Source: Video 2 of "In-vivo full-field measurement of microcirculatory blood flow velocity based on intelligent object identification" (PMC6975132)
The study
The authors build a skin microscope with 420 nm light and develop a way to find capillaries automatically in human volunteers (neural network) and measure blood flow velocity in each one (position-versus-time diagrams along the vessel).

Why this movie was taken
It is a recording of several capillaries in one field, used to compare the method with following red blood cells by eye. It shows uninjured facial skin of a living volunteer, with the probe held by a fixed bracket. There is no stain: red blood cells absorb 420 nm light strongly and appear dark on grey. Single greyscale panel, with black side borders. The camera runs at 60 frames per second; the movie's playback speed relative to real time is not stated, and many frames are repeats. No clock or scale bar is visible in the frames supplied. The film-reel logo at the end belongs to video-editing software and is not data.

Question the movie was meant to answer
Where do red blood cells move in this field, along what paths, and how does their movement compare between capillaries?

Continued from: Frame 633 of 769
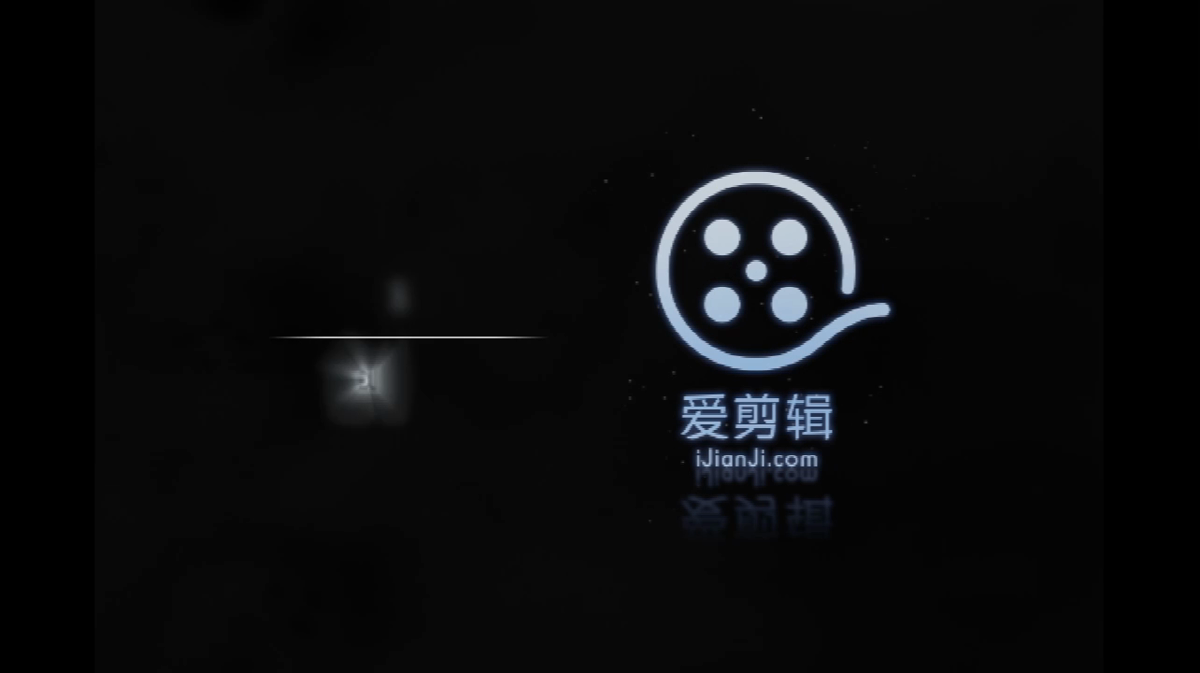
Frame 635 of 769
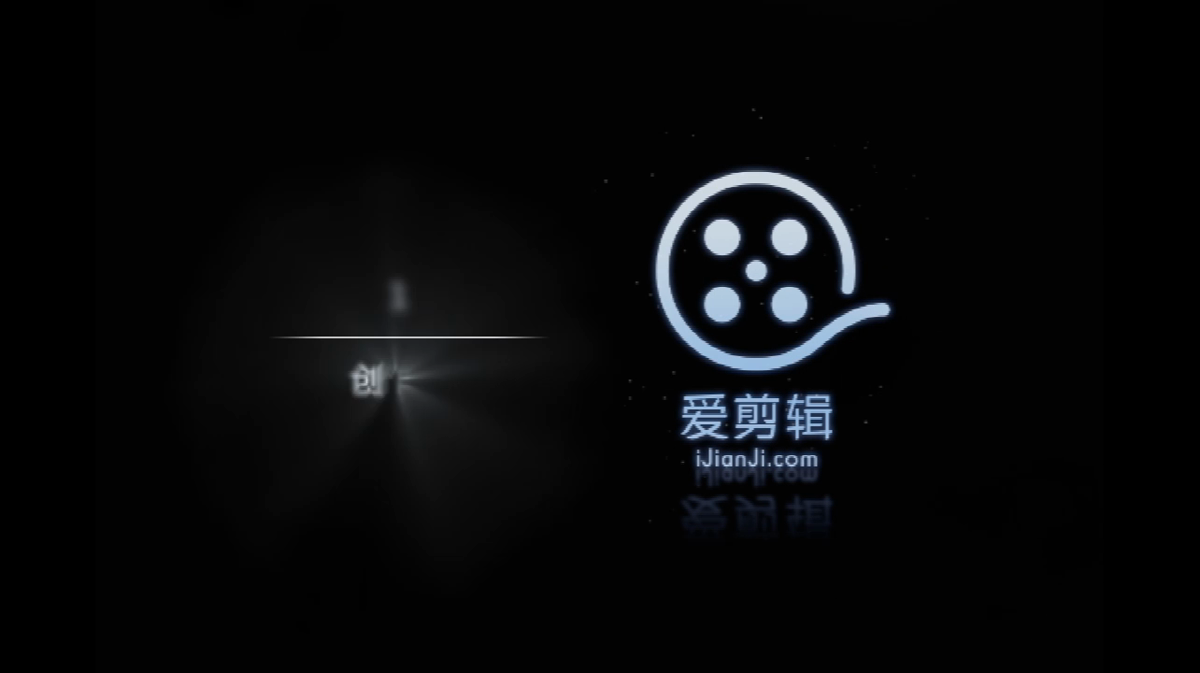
The capillaries and their red cells stay out of view, so this interval says nothing about flow in the volunteer's skin. Even the bare hint of the dark body at the tissue edge has gone, and everything that changes belongs to the editing software's title, whose lettering and spreading glow are not cells, vessels or light from the tissue.

The loss of the tissue picture is the end of the fade and cannot be read as stasis or falling perfusion. Blood was probably still passing through these vessels, since red cells rearranged in several capillaries at once at frame 617, and in the vessel below the hairpin again at 627. The biological conclusions stand: one-way passage of red cells along fixed paths, supply out of step between neighbours, and relative paces that can be compared between vessels, although real speeds cannot be given without a scale and a time base.

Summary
Capillaries just beneath the epidermis carry red cells in single file or short trains separated by plasma. Haemoglobin absorbs 420 nm light, so a vessel shows only where cells occupy it. Real elapsed time is unknown, so times are frame numbers; up to about 507 roughly three file frames in ten carry a new picture, and the rest are repeats.

From frame 1 to 81, cells outline several loops. The hairpin moves unevenly, slows and then nearly stalls between about 91 and 141, with a train held at its crest and its upper limb empty, while its neighbours keep flowing. It moves off from about 145, is empty at 171, takes new cells at 175 and is filled by 181. Afterwards its supply is sustained and about three times as fast as early on. Throughout, the vessel below alternates between a packed bend and scattered cells, the central loop carries a few cells, and the vessel across the field swings between trains and one cell. Skin drift moves all of them together, most clearly around 151 to 201 and 413 to 453. The picture softens after 509 and fades from 607; cells last rearrange in several vessels at 617 and in the vessel below at 627, and almost nothing is readable from 631.

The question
Largely answered. Each vessel has a fixed path and one direction. The hairpin runs from upper limb, round the crest, to lower limb. The central loop runs from its far limb, round a sharp bend and up the near limb to the shadowed stretch. The vessel below runs from its short limb, round its bend and over the arch into the longer limb. The vessel across the field runs toward its shadow, and the small edge loop from lower to upper limb. Between successive new pictures, cells in the central loop move about 75 pixels along the path and the hairpin about 70 after 237 (about 20 before 80 and almost none at 101 to 141); the opposite vessel moves about 46 and the one below about 28. These are typical shifts in the image plane, so depth is ignored and paces are relative: scale and playback speed are unknown. Supply is not speed, since the sparse central loop is among the fastest. The hairpin's later pace is the least certain value.

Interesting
First, one loop nearly stalled while its neighbours kept flowing (frames 91 to 141), then emptied and refilled densely. I am confident of the event, not its cause. A slow white cell upstream is possible: white cells are transparent at 420 nm, with red cells building up behind them and depleted ahead (PMC5871877). A narrowed feeding vessel or local probe pressure could do the same. Longer recordings at the native frame rate with pressure logged, and labelled or phase-contrast imaging of white cells, would separate these.

Second, neighbouring capillaries fill and empty out of step. Unequal partitioning of red cells at bifurcations is the main source of uneven haematocrit in simulated brain capillary networks (PMC6750893), and could act here, as could independent arteriolar tone. I am confident of the asynchrony but not its cause. Imaging the feeding branches would help; local warming could test tone.

Third, the hairpin, the vessel below and the one across the field each have a diffuse shadow to the same side, moving with the skin. It could be deeper blood or melanin around the papilla. The shared placement is fairly clear; its origin is unknown. Comparing 420 nm with a wavelength haemoglobin absorbs weakly, plus focus stacks, would distinguish them.

